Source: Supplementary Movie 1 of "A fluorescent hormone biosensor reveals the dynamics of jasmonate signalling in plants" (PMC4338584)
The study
The authors build a fluorescent sensor for perception of the plant stress hormone jasmonate (JA) in Arabidopsis thaliana seedlings, and test its specificity and its use in living roots.

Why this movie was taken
It is part of the basic test of the sensor. A living root is treated with 1 µM coronatine, a bacterial toxin that resembles the active hormone JA-Ile and strongly activates the JA receptor. Left panel, yellow: Jas9-VENUS, the Jas motif of the JAZ9 protein (the part recognised by the JA co-receptor COI1) fused to the yellow fluorescent protein VENUS and a nuclear localisation signal. Right panel, red: H2B-RFP, a nuclear histone marker in the same root, used as the reference for ratio measurements. Both are driven by the constitutive 35S promoter. Confocal imaging with a 10x objective, one image every 2 min; the printed clock runs from 0 to 58 min. No scale bar is visible.

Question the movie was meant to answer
Does the fluorescence in each channel change after coronatine treatment, and if so how, when and where along the root?

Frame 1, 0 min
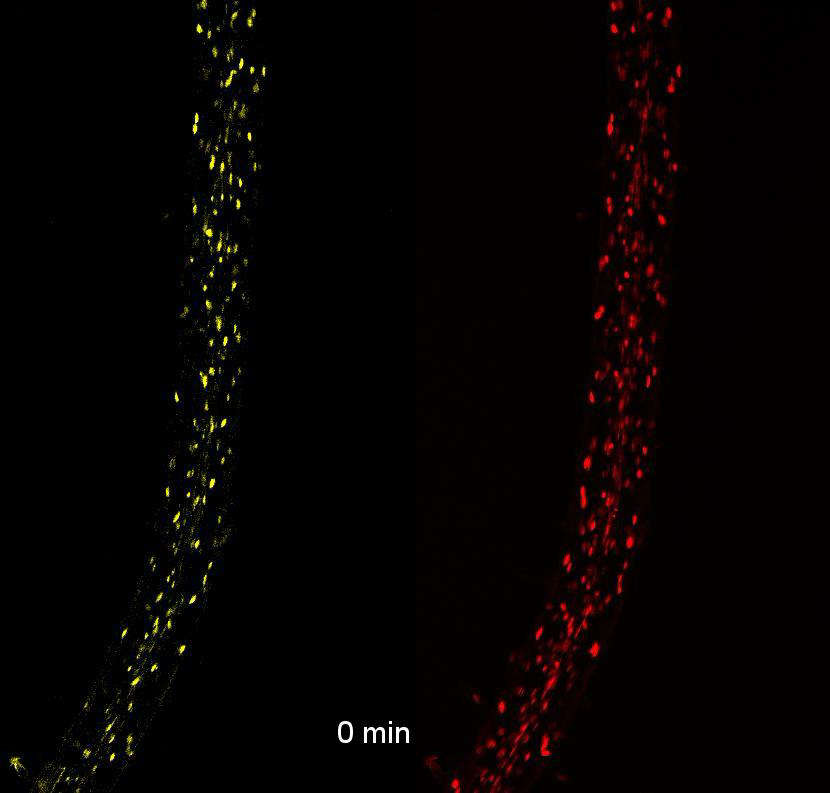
In this root every cell carries its own readout of jasmonate perception. The 35S promoter drives continuous synthesis of Jas9-VENUS, so nuclear brightness reflects the balance between production and destruction. From other work, the Jas motif is a degron: JA-Ile, or its mimic coronatine, joins it to COI1, the F-box subunit of an SCF ubiquitin ligase, and the tagged protein goes to the 26S proteasome. On native JAZ repressors, this loss frees transcription factors such as MYC2 to switch on defence and growth-restraining genes. H2B-RFP, held in chromatin and lacking the degron, should be spared, so it controls for focus, movement and general changes in expression.

At 0 min the sensor is intact. Jas9-VENUS fills discrete nuclei along the whole visible root, many of them matching H2B-RFP nuclei, which implies that JA-Ile is too low, or has acted too briefly, to clear it. Narrow, lengthwise nuclei crowd the centre, probably in the stele, with others toward the flanks; no root tip is visible, so this is probably differentiated root. Sensor brightness varies between nuclei, which could reflect depth, expression or basal turnover. The test is whether coronatine removes VENUS selectively, and whether outer cells, nearer the medium, respond first.

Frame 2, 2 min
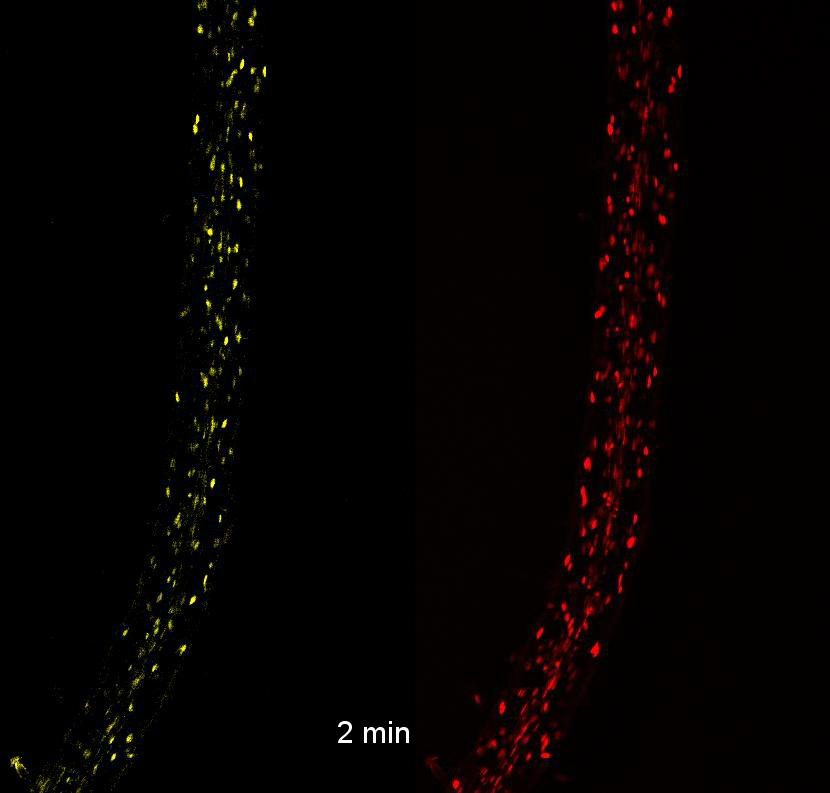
The root is already losing Jas9-VENUS. Within two minutes the typical sensor nucleus drops by about a quarter, while H2B-RFP nuclei in the same tissue keep their brightness and position. Loss confined to the sensor is what COI1-dependent degradation would give, and a large focus shift would be expected to touch both markers. One step cannot exclude VENUS bleaching, or a brief stop in synthesis that stable histone-bound H2B-RFP would not reveal.

The dimming is uneven: nuclei in the middle of the root fall most, while a pair of nuclei at one flank and several others stay bright beside fading neighbours. Cells probably differ in coronatine uptake, COI1 activity or sensor supply. If anything, the outer cells, nearer the medium, are not the first to respond. Coronatine has to enter cells and assemble the COI1–Jas complex, and ubiquitination and proteolysis follow, so a fall this early implies that each of these steps is fast, although most of the sensor remains.

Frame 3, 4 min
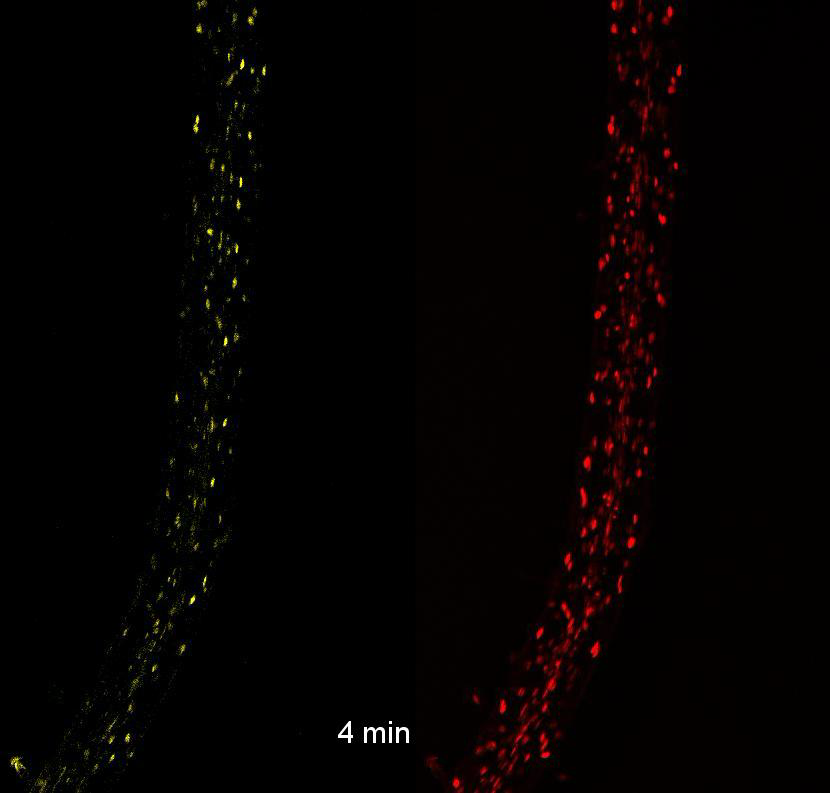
The root's cells are still losing Jas9-VENUS, and this second step in the same direction makes steady net loss clear: the typical nucleus now holds about half its starting sensor. Between 2 and 4 min, many mid-root nuclei dim or shrink to faint specks and some of the weakest almost disappear, while H2B-RFP nuclei barely change, which argues against movement or refocusing. The loss is spread along the visible root, with no wave from one end and no outer-to-inner order, so coronatine has probably already reached cells at many depths.

Strongly labelled nuclei persist, but the flank pair has lost roughly a third. Part of that lag could be display saturation hiding the first loss in the brightest nuclei. A larger starting store cannot be the whole reason, because the fraction lost differs between nuclei and depends little on initial brightness.

COI1-dependent proteolysis outpacing 35S-driven supply remains the likeliest cause, but VENUS-specific bleaching is still possible without a mock-treated root.

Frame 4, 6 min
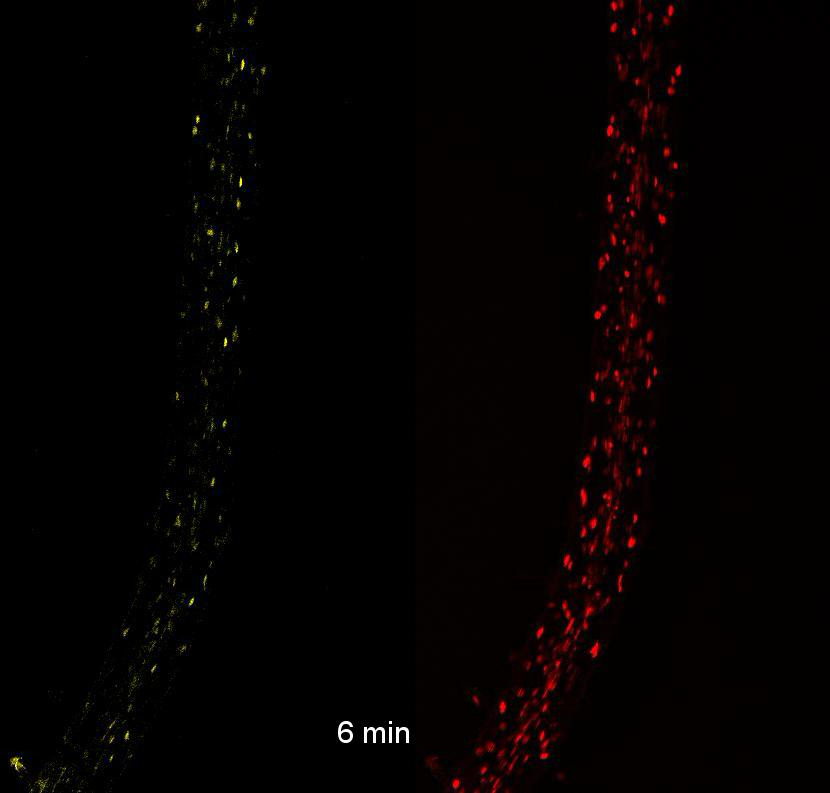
The root's brightest cells are now losing Jas9-VENUS too, so their earlier persistence was a delay rather than resistance. The typical nucleus holds about 30% of its starting sensor. The flank pair has fallen to about half, as has a nucleus at the opposite flank higher up, and a large flank nucleus on the lower bend is down to about a third. That last nucleus keeps a strong H2B-RFP signal, so the nucleus itself is still there while its sensor goes.

Cells that looked similarly bright at 4 min now differ: several slender nuclei still hold compact sensor signal, most of them between the root's midline and the flank on the outer side of the bend. Half-clearance comes at about 3 min on the inner side of the bend and about 4 min on the outer side. Outer cells do not lead: flank nuclei include some of the slowest, and central nuclei fall at least as early. Access to the medium, viewing depth, or real differences in uptake or COI1 could produce this asymmetry. Uniform bleaching should dim similar nuclei alike, so the divergence modestly favours cell-specific COI1-dependent degradation. Weak sensor signal remains along the whole root, so clearance is incomplete.

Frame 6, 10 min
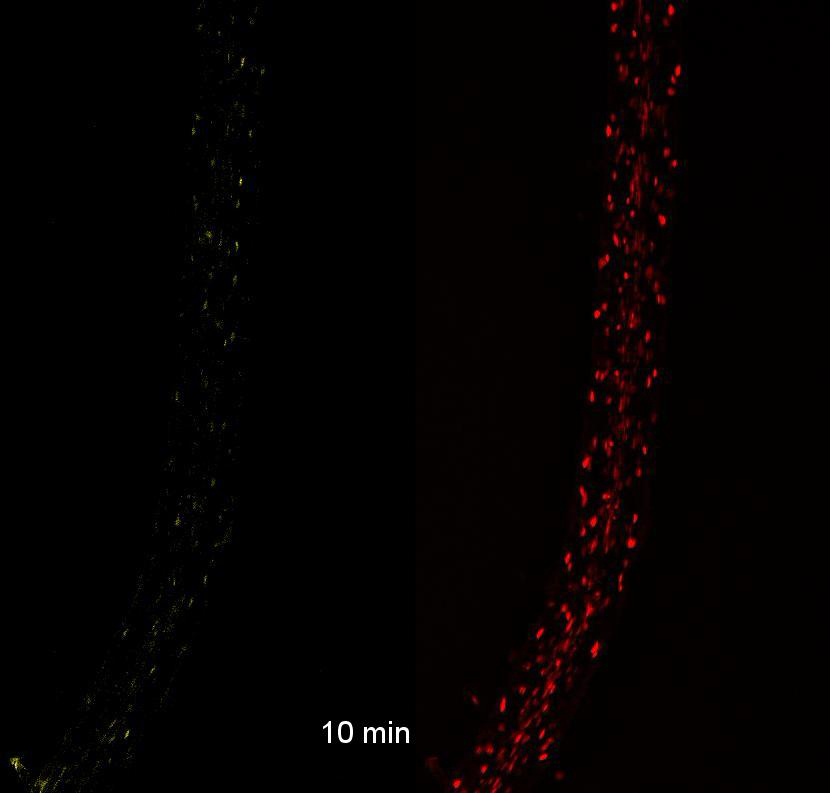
The root's slower cells are now catching up: by 10 min every measured nucleus has lost more than half of its Jas9-VENUS, and the typical one retains about an eighth. The slender nuclei that held compact sensor signal at 6 min fade to specks: on the lower bend most of that drop comes by 8 min, while a few in the upper root hold out until between 8 and 10 min. Any cell-to-cell delay is therefore only minutes long. Coronatine uptake and COI1 engagement are probably not far apart across these tissues.

H2B-RFP nuclei stay in place, so nuclei and chromatin persist, although their signal has dipped by roughly a tenth since 0 min. The dip is larger in sensor-rich nuclei, so a little VENUS light probably reaches the reference channel; the sensor's loss is far larger. A diffuse patch beside the lower end, weak for H2B-RFP and probably autofluorescent, dims by about a third over this interval. Some focus or detection change may therefore add to the apparent loss, but cannot account for it. Bleaching also looks too slow: in the same study's wounding movie, imaged every 2 min, sensor nuclei still hold about 85% after 10 min, provided the illumination was similar. The faint nuclear remainder could be sensor not yet degraded or newly supplied by 35S.

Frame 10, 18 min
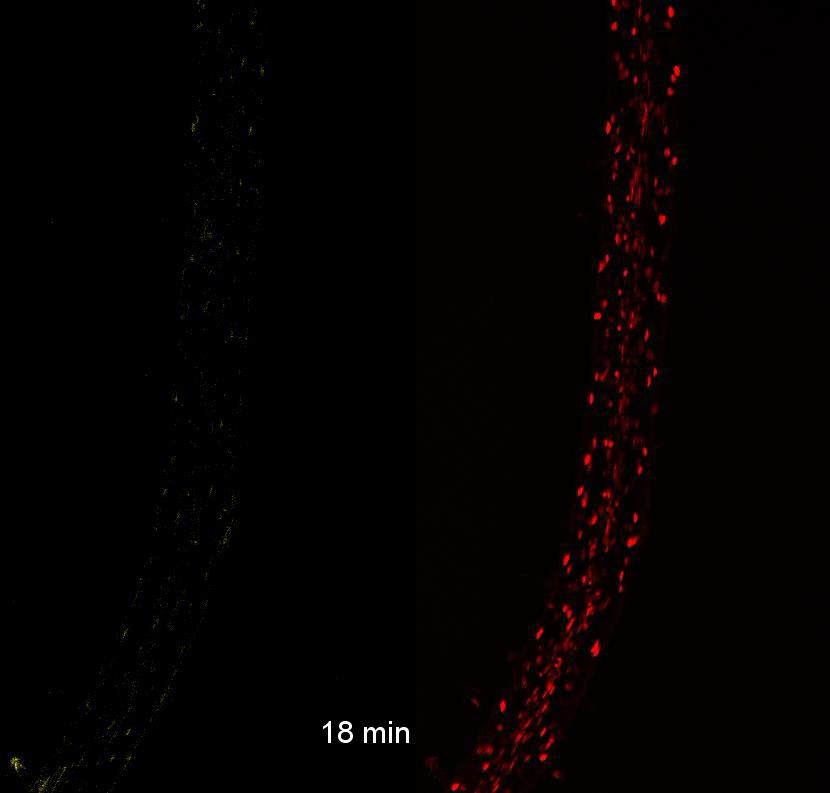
The root's cells have cleared nearly all their detectable Jas9-VENUS, and the loss is now levelling off. The last compact sensor nuclei in the upper root and lower bend fade mostly between 10 and 14 min, and little more changes by 18 min. Such slowing is expected as COI1-dependent degradation runs out of substrate and the small remaining pool nears a balance with 35S-driven synthesis. Bleaching would also decay this way, so the curve's shape does not separate the two.

H2B-RFP nuclei remain bright along the whole root, with only small changes in outline that slight nuclear movement or focus would explain. The cells thus keep their nuclei and chromatin while the sensor disappears.

Some of the faint remainder now follows the root's edge in thin lines rather than filling nuclei, so it is probably wall autofluorescence; the earlier reading of the residue as sensor holds only for the few remaining nuclear specks. Near this detection floor, differences between cell layers can no longer be judged.

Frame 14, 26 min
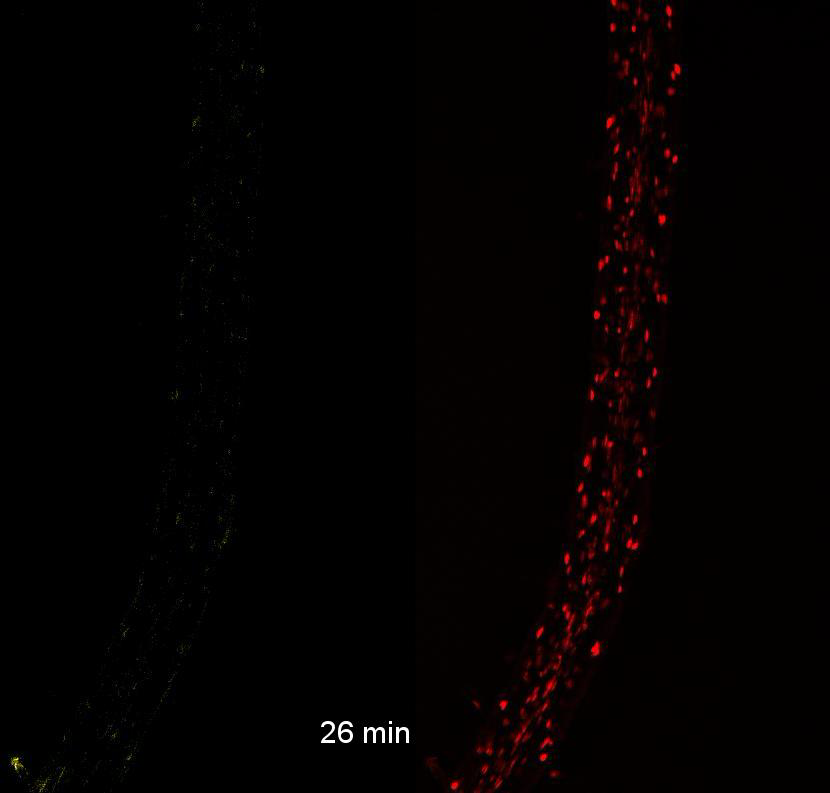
The root's cells are holding Jas9-VENUS at its low plateau, with no sign of recovery over these eight minutes. The few specks left in the upper root thin slightly, but this is close to frame-to-frame flicker, and most of the faint remainder still follows cell edges. If 35S-driven synthesis continues, staying this low needs continued removal, probably because coronatine keeps COI1 engaged so that new sensor is destroyed about as fast as it appears. From other work, coronatine is more stable than JA-Ile, which would suit a sustained response. Slow resupply or repeated VENUS bleaching could also keep the signal down.

H2B-RFP nuclei persist along the whole root. One elongated signal at the flank of the bend resolves into two adjacent spots by about 24 min, more likely two nuclei shifting slightly in depth or position than a division, since no mitotic chromosomes are seen. The autofluorescent patch also persists, so detection in the sensor channel has not failed.

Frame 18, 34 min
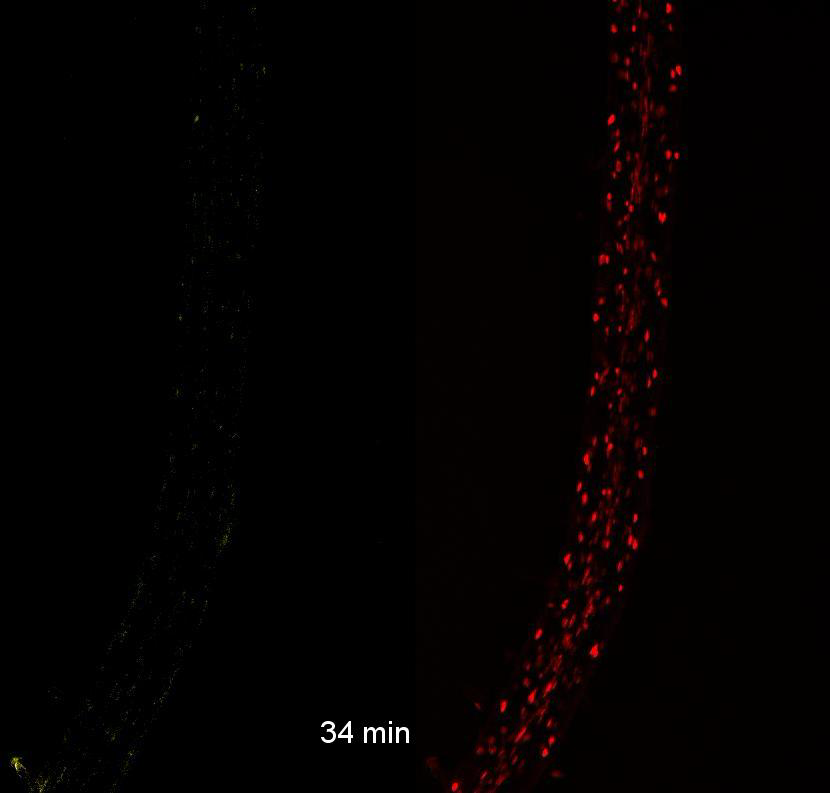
The root's cells keep Jas9-VENUS at its floor from 26 to 34 min, with no recovery and no region responding differently. A compact speck on one flank of the upper root, lying where an H2B-RFP nucleus sits, looks slightly sharper at 34 min and moves a little up the root with that nucleus. It is probably residual sensor in one nucleus, and its change in brightness is no larger than flicker, so it is not evidence of resynthesis. The sustained low still fits continued COI1-dependent removal of new sensor, but the movie cannot measure that turnover.

H2B-RFP nuclei stay bright, but some shift slightly relative to their neighbours: in one upper flank pair, one nucleus moves up the root while its partner moves slightly down. Root drift alone would carry both the same way, so these nuclei may be moving within their cells, although a change in focus could contribute. In Arabidopsis, myosin XI-i links the nucleus to actin and helps drive such movement. Shifts this small, with some change in outline, do not show that the cells are alive: preserved H2B-RFP shows only that nuclei persist.

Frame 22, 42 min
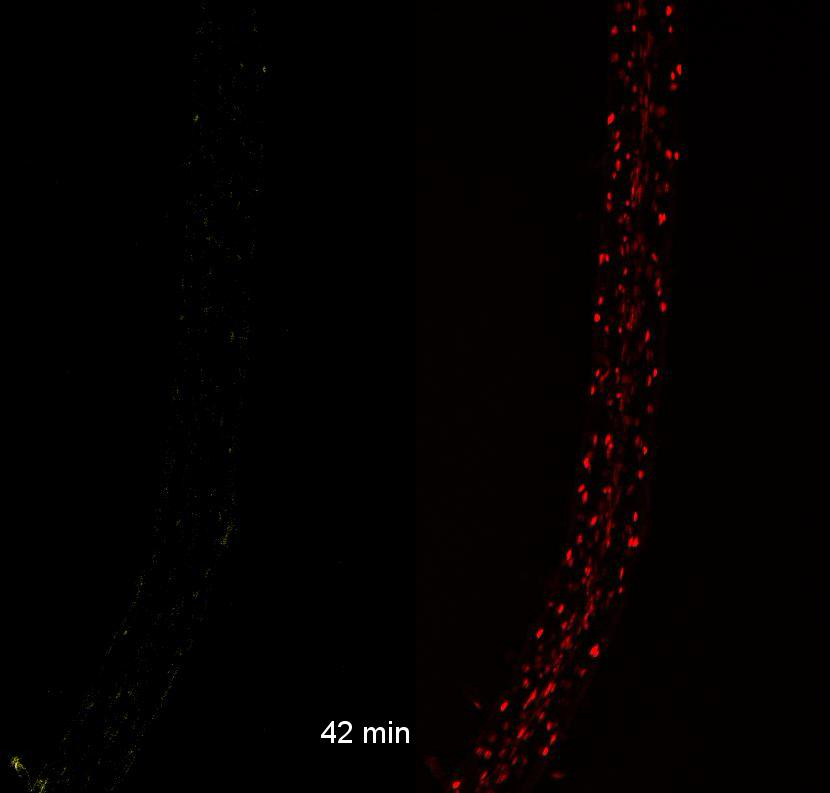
The root's cells still hold Jas9-VENUS at its floor at 42 min, with no rebound anywhere along the visible root. The upper-flank speck noted at 34 min fades, returns and fades again, so it shows neither resynthesis nor further loss. In native signalling, MYC2 switches JAZ genes back on and so helps rebuild repressors (PMC12647438). The 35S-driven sensor lacks that promoter feedback, so its flat signal probably reports sustained coronatine perception by COI1 and does not show whether native JAZ proteins are recovering.

H2B-RFP nuclei stay bright and mostly in place. A few flank nuclei move slightly relative to their neighbours or separate more clearly, but some also change outline, as a small focus shift would produce.

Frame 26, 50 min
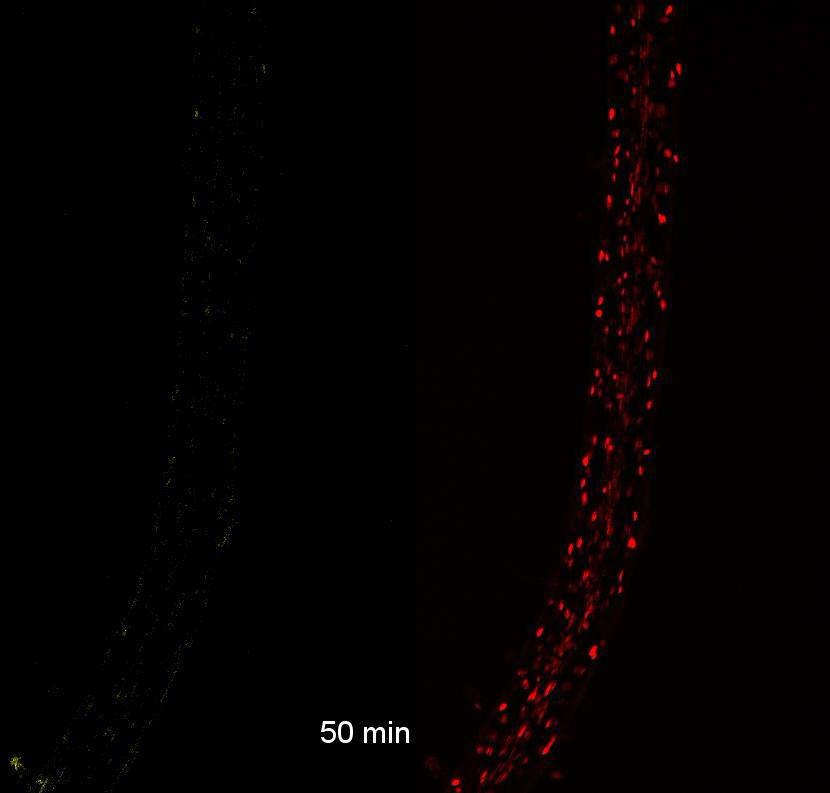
The root's cells still hold Jas9-VENUS at its floor at 50 min, so sensor loss has now lasted about half an hour without visible recovery. This continues to fit COI1-dependent destruction keeping pace with 35S-driven supply.

The faint sensor speck on the upper flank stays with its bright H2B-RFP nucleus, which it has followed up the root since about 18 min. That links the speck to the nucleus rather than to wall autofluorescence. Bleed-through from H2B-RFP is an unlikely source, because several nuclei with equal or stronger H2B-RFP show much less signal in the sensor channel. A few cells therefore probably keep a little undegraded or newly made sensor. This speck dims again by 50 min, so it is not a recovery.

H2B-RFP persists along the root, but nuclear outlines change: a flank signal on the inner side of the bend resolves into two spots by 46 min. On the outer side, two spots distinct at 44 min come to look like one by 48 min, as do two near the lower end by 50 min. These opposite changes suggest nuclei shifting or overlapping in depth rather than dividing; a small focus change could contribute.

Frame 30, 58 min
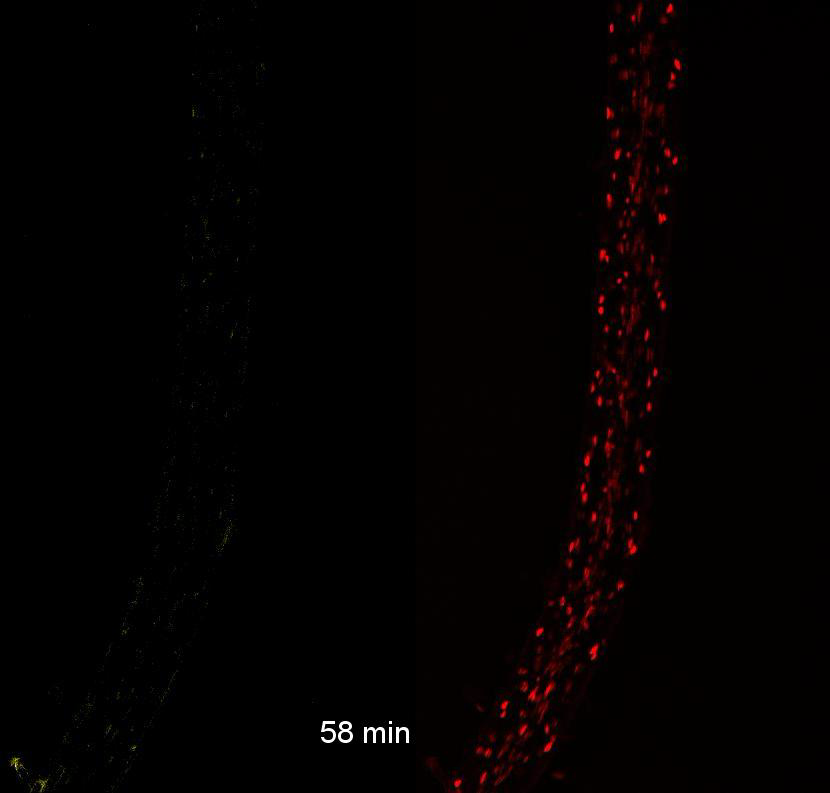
The root's cells end the hour with Jas9-VENUS still at its floor. The upper-flank speck fades further and the other nuclear specks only flicker, so no cell visibly rebuilds its sensor pool, as expected if coronatine keeps COI1 engaged.

H2B-RFP nuclei persist along the whole root, but some neighbours change spacing. The bright signal on the outer side of the bend stretches by 52 min and is again two spots by 54 min, while two spots just below it come to look like one. The bend pair had already been apart and overlapped before, so it is two neighbouring nuclei shifting in depth or focus, not a division.

Over the movie, the sensor halves in about 4 min in the typical nucleus, falls to about an eighth by 10 min and to about 5% by 18 min, along the whole visible root. Flank nuclei do not lead central ones. H2B-RFP nuclei lose only about 30% over the hour, partly early and partly as a slow decline. This fits rapid, selective COI1-dependent degradation. The same study's wounding movie keeps about 85% of nuclear sensor after 10 min at the same imaging interval, so bleaching is an unlikely main cause if illumination was comparable. Proof needs a mock-treated root under identical settings, and a *coi1* mutant or a sensor with a disabled Jas motif to show the mechanism.

